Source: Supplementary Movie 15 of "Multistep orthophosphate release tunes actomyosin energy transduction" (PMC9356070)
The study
The authors ask how release of phosphate, a product of ATP breakdown, relates to the power-stroke, the swing of the myosin lever arm. They combine modelling, single-molecule fluorescence and high-speed atomic force microscopy (hs-AFM) of purified proteins.

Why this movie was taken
It is one of the added raw hs-AFM recordings, and is listed among the data for lever arm angles. Heavy meromyosin (HMM, a two-headed myosin fragment) and actin filaments, both from rabbit skeletal muscle, lie on a lipid bilayer on mica. The angle data come from HMM whose two heads bind two roughly parallel filaments. ADP is present; metavanadate or para-aminoblebbistatin was probably added, but the caption does not say which. There is no fluorescent label: colour shows surface height, normally brighter for higher. Four panels sit side by side, each with its own clock (the second starts at 3.65 s); panels turn black, apparently when their recording ends. About 0.15 s per frame. The scale bar length is not stated for this movie (30 nm in the related figure).

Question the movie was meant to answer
How is the lever arm of an actin-bound myosin head oriented over time without ATP?

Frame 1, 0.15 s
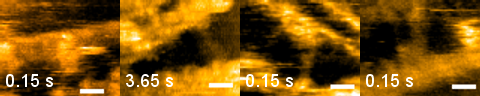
Each heavy meromyosin (HMM) carries two motor heads, each with an actin-binding motor domain and a lever arm stiffened by light chains; the two levers meet at a short coiled-coil tail. In muscle, ATP detaches a head and its hydrolysis primes the lever. Rebinding to actin, with phosphate release, then accompanies the lever's swing, and ADP leaves later. How the swing and phosphate release are ordered is the study's question.

Here there is ADP but no ATP, so heads should bind actin and not cycle. If metavanadate is present, it could stand in for phosphate and favour a primed, pre-stroke-like state (PMC12689349), in which binding is weaker; para-aminoblebbistatin would also hinder the stroke. An HMM straddling two filaments lays its levers out across the gap, where their angle to actin can be read.

At the start, actin filaments stand up as tall ridges, clearest as diagonal bands in the second and third panels. Lower material already spans the gap in several places, probably HMM attached at both ends: a thin strand in the third panel, a broader column in the fourth, and a very faint slanted thread in the second. A slower recording of that second site (Supplementary Movie 14) shows the thread plainly as an arc between the same filaments. The first panel's bridge is blurred. Individual heads and levers are not resolved, so one frame cannot tell pre- from post-stroke orientation.

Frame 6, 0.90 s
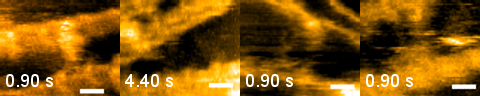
The bridging myosin mostly holds its place while a taller neighbour moves freely, which fits firm binding to actin without ATP in one case and a loose tether in the other. In the first panel, the probable HMM keeps its attachment at the upper filament throughout, and its outline sharpens from a blur into a column reaching toward the lower filament. Its lean shows no sustained swing, but the levers are still unresolved.

In the fourth panel, a tall body beside the broad column changes shape and place in almost every frame: two lobes early on, then shifted toward the column and stretched, then back and reduced to a streak. Such back-and-forth motion suggests Brownian wobble, perhaps of a partly attached HMM, with some pushing by the tip; it is not evidence of a directed stroke. The column beside it persists until the last frame, where scan streaks obscure its upper part.

The third panel's strand fades in and out and is now unclear, so detachment cannot be claimed. In the second panel, the faint slanted thread spans the gap until 3.95 s on its clock; from 4.10 s only its lower part, rising from the lower filament, can be followed. Its foot has not moved, so poor tracking of a low, thin link is as likely as release of the upper head.

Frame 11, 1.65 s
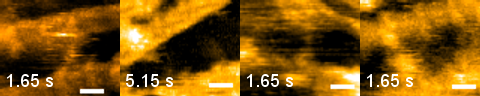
The actin-bound myosin still gives no sign of a directed lever swing. The largest change, in the fourth panel, is the whole assembly moving sideways. From 1.05 s the bridging column, the gaps beside it and both filaments shift together at a steady pace of about 20 nm per frame (if the bar is 30 nm), and an oblique tall bridge, probably another HMM, comes into view behind them. A lever stroke would change one bridge's angle relative to its filaments, not carry everything along. Without ATP, motor-driven sliding is unlikely; a pace so even and shared by both filaments favours stage or scan drift over filaments slipping on the fluid bilayer.

In the third panel, the strand is visible again at the same site by 1.05 s and stays faintly traceable, so its earlier fading was probably poor tracking or wobble rather than detachment. In the first panel, the HMM column reaches the lower filament through a narrow neck at 1.05–1.35 s, the best sign so far that both its heads are bound. Its upper part then breaks into streaks, with the tallest spot about 15 nm off its former place, perhaps because a head loosened or the tip disturbed it; release is not established. In the second panel, the faint thread is traceable again by 5.15 s on its clock with its earlier slant, so that HMM had probably not let go.

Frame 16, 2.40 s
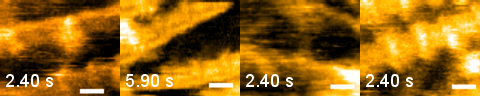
The bridging myosin now shows more clearly, and none of it makes a sustained swing. In the third panel the strand is distinct from 1.80 s and keeps its site and roughly upright course between the filaments until 2.40 s. That supports firm attachment at both ends and makes the earlier fading a tracking problem. In the second panel, the faint thread keeps its slant until 5.60 s on its clock and is no longer traceable in the next two frames.

In the first panel, the HMM still sits at the same place on the upper filament, its streaks resolving by 2.40 s into a tall, upright column. Complete release is therefore unlikely. A low gap mostly separates it from the lower filament, but a bump there stays lined up beneath it. Either that head has let go and the molecule folded back, or a second head remains bound there through a part too low to resolve; its changed outline is not proof of a stroke.

The fourth panel's oblique bridge and neighbouring filament keep travelling together, then nearly stop after 2.25 s, again favouring drift. The travel since 1.05 s totals about 160 nm if the bar is 30 nm, more than the field's width, so the column seen at the start has left and a different stretch of filament is now in view. Tall spots line it, about 36–40 nm apart, close to actin's half-helical repeat. They are probably bound heads or helix crossovers.

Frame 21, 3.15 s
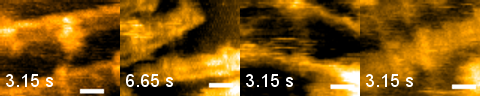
The HMM bridges hold their sites while their surroundings move, so there is still no sustained lever swing. In the first panel, the column's top is lost at 2.85 s, with a tall streak beside it on the upper filament, and is back by 3.00 s. That suggests a flexible or briefly disturbed head, not release. The bump on the lower filament stays lined up beneath the column, which favours a bound second head, joined by a part too low to resolve.

In the second panel, the upper actin filament, probably a bundle, loses its end within one frame, roughly 35 nm if the bar is 30 nm. That is too fast for subunit-by-subunit loss; breakage or displacement is likelier. Tall scan streaks cross the cut end at 6.05–6.35 s on its clock, which points to the tip. At the same moment a gap widens beneath the lower filament, separating it from its neighbour, so the disturbance was not confined to one end. The break lies close to where the faint thread had met the upper filament, and the thread does not reappear.

The third panel's strand is clear at its old site at 2.85 s, then fades again. In the fourth, one tall spot is reduced to a streak by 2.55 s, favouring a loosely held head there over a helix crossover; the later panel-wide dimming is a height-baseline change.

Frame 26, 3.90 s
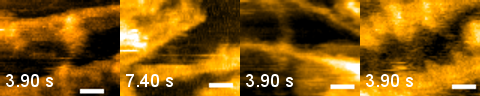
The bridging myosin stays attached to actin, and where it moves it travels with its surroundings, so there is still no sign of a directed lever swing. In the first panel, the HMM column keeps its site on the upper filament. At 3.30–3.45 s a faint neck joins it to the bump below, then is lost again, supporting a second head bound there with a thin, poorly tracked link.

In the third panel, the strand is plain at 3.45 s and again at 3.90 s, by which time it has moved sideways along with the filaments and the edge below: drift rather than a step or stroke. Its lean does flicker, by roughly 25° between 3.30 and 3.45 s, but the new lean is not kept.

The fourth panel's assembly, nearly still along the filaments since 2.25 s, now moves across them, by about 55 nm if the bar is 30 nm, until 3.75 s, and then stops. Myosin pulls along actin's axis, so this direction again points to drift. Two tall spots about 35 nm apart keep their spacing, and each has a lobe reaching into the gap. Bound heads near successive helical repeats are likely, but no complete bridge is resolved.

The second panel's cut filament end has not receded further, which fits one abrupt break or displacement, not continuing depolymerisation.

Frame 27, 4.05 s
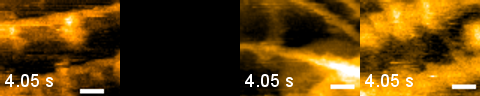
Over this one frame the actin-bound myosin stays put, again without a visible lever swing. In the third panel, the faint strand shifts sideways by about 15 nm if the bar is 30 nm, and the lower filament shifts the same way by a similar amount. A stroke would tilt the strand relative to its filaments, so this is more of the drift seen at 3.90 s, and the strand's persistence through it supports attachment at both ends.

In the first panel, the HMM column keeps its site and its tall top on the upper filament, which fits a motor domain bound there. The bump below also stays, but no neck joins them in this frame. The fourth panel's two tall spots hold their spacing with the assembly now nearly still.

The second panel has gone black because its recording ended, not through any molecular event. Its faint thread, probably an HMM, had kept one slant from 3.65 to 5.60 s on its clock, with gaps in visibility, and was not seen again after the filament end was lost. That supports a held orientation, although the thread was too faint to separate two levers.

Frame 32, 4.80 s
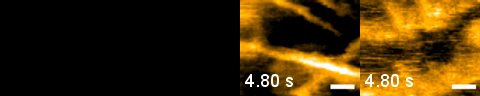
The bridging myosin stays attached where it can be followed, and no directed lever swing is resolved. In the first panel, the HMM still hangs from the upper filament in its last image at 4.20 s, but its tallest part has moved about 10 nm toward the gap (if the bar is 30 nm) and the bump below is no longer distinct. A head could have rocked or been pushed by the tip; with one image and then the recording's end, a stroke cannot be claimed.

In the third panel, the strand is clear until 4.35 s, then merges on one side with a broader streaky patch of intermediate height. A taller ridge along the patch's edge continues it, at the same place at 4.65 s and then shifted with the filaments by 4.80 s, so the HMM has probably stayed attached through more drift. The upper actin filament thins from 4.50 s and shows a tapering end, which afterwards only moves with the field. It may have broken there, or the drift may simply have brought its end into view.

In the fourth panel, the two tall spots blur after 4.20 s. The gap hardly moves, suggesting wobbling heads or poorer tracking, not further travel.

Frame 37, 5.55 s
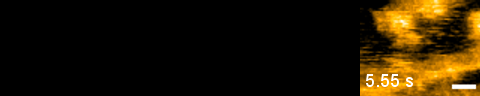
In the one recording still running, the fourth, a bridging HMM probably holds two actin filaments together, and its visible outline varies without a directed lever swing. The gap is streaky at 4.95 s, while both filaments jump together by roughly 10–15 nm across their length (if the bar is 30 nm), more drift. From 5.10 s a lobe reaches down from the upper filament, and by 5.40 s a low, broad column spans to the lower filament, with clear gaps on both sides. This is the first near-complete bridge there since the assembly stopped travelling.

By 5.55 s the lobe is taller and leans obliquely, while the part near the lower filament is lost in streaks. A head there may have let go, but a low, flexible link that the tip failed to track would look the same. From 5.10 s the gap and both filaments barely move, so drift does not explain this change; wobble, tip pushing or height scaling might. The lobe is also broad enough to hold more than one molecule, so its lean is not a lever angle.

The third recording has ended, leaving its strand's fate unknown.

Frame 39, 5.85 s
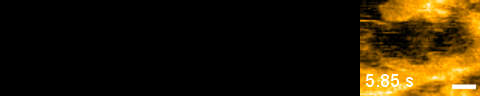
The bridging HMM loses its tall, oblique part within a single 0.15 s frame, more likely by folding back, flattening or partly detaching than by a lever swing. By 5.70 s the lobe that reached into the gap has shrunk to a blunt edge on the upper actin filament. About 30 nm of it is gone if the bar is 30 nm, too much for one lever to account for, and no intermediate angle is seen. At 5.85 s the edge is unchanged.

One tall scan line crosses the gap at 5.70 s where the lobe had been, so the tip may have hit or dragged a loose molecule, though a feedback error would look the same.

A faint, low column now divides the gap near the lobe's former lower end, so some HMM may still link the filaments; complete release is not shown. The lobe's short life supports reading its lean as wobble or tip pushing. The lower filament's brightening is probably partly height rescaling.

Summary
Each HMM has two heads that can bind actin. ATP would normally detach and re-prime them, but with ADP and no ATP, the heads should stay attached without cycling. In the first recording, a probable HMM kept its site on the upper filament from 0.15 to 4.20 s, despite changes in its outline, and a faint neck joined it to the lower filament at 1.05–1.35 and 3.30–3.45 s. The second recording's very faint thread kept one slant across the gap from 3.65 to 5.60 s on its clock, then was lost. The third recording's strand linked two filaments, with gaps in visibility, until 4.35 s and probably 4.80 s, and moved sideways with them. In the fourth, a tall body wobbled during the first second. The assembly then travelled steadily about 160 nm (if the bar is 30 nm) between 1.05 and 2.25 s, paused, and moved across its filaments until 3.75 s. A late bridge, not the original one, appeared at 5.10–5.55 s and lost its tall part by 5.70 s. Persistent attachment with Brownian wobble, drift and some tip disturbance explains most of this better than motor cycling.

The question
The movie answers this partly. The bridging myosin showed no sustained, directed change in orientation without ATP. The third panel is the best evidence: in frames where its strand was clear (0.15, 1.80–2.40, 3.45, 3.90 s) its lean stayed within about 25°, flickering back and forth with no step kept, even while everything drifted. The second panel's thread and the first panel's column (within about 15° when clear) agree, although the column's top rocked or was displaced by 4.20 s. The fourth panel's oblique lobe at 5.55 s was too broad and brief to give a lever angle. Motor domains, levers and filament polarity were not resolved, so I cannot give an angle or call any head pre- or post-stroke. The authors report states about 30° apart, little more than the single-frame flicker here, so brief swings could be missed or mimicked by noise.

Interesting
An actin end was lost abruptly. The second panel's upper filament lost roughly 35 nm (if the bar is 30 nm) between 5.90 and 6.05 s on its clock, under tall scan streaks and near the thread's attachment, then stopped receding. Breakage or displacement by the tip is likely; I am moderately sure. The third panel's tapering end (4.50 s) may only have drifted into view. Varying tip force, with and without HMM, would test whether bound myosin weakens actin.

Two tall spots in the fourth panel stayed about 35 nm apart (3.90 s), near actin's half-helical repeat. Heads may favour sites facing the gap. Confidence is low to moderate, since helix crossovers look similar. Spacing statistics on bare and HMM-decorated filaments would help.

The HMM link seemed compliant: the first panel's neck came and went while its attachment site persisted. The heads' junction may flex, or the tip may track it poorly; confidence is low. Faster, lower-force scans of cross-linked and native HMM would separate these.

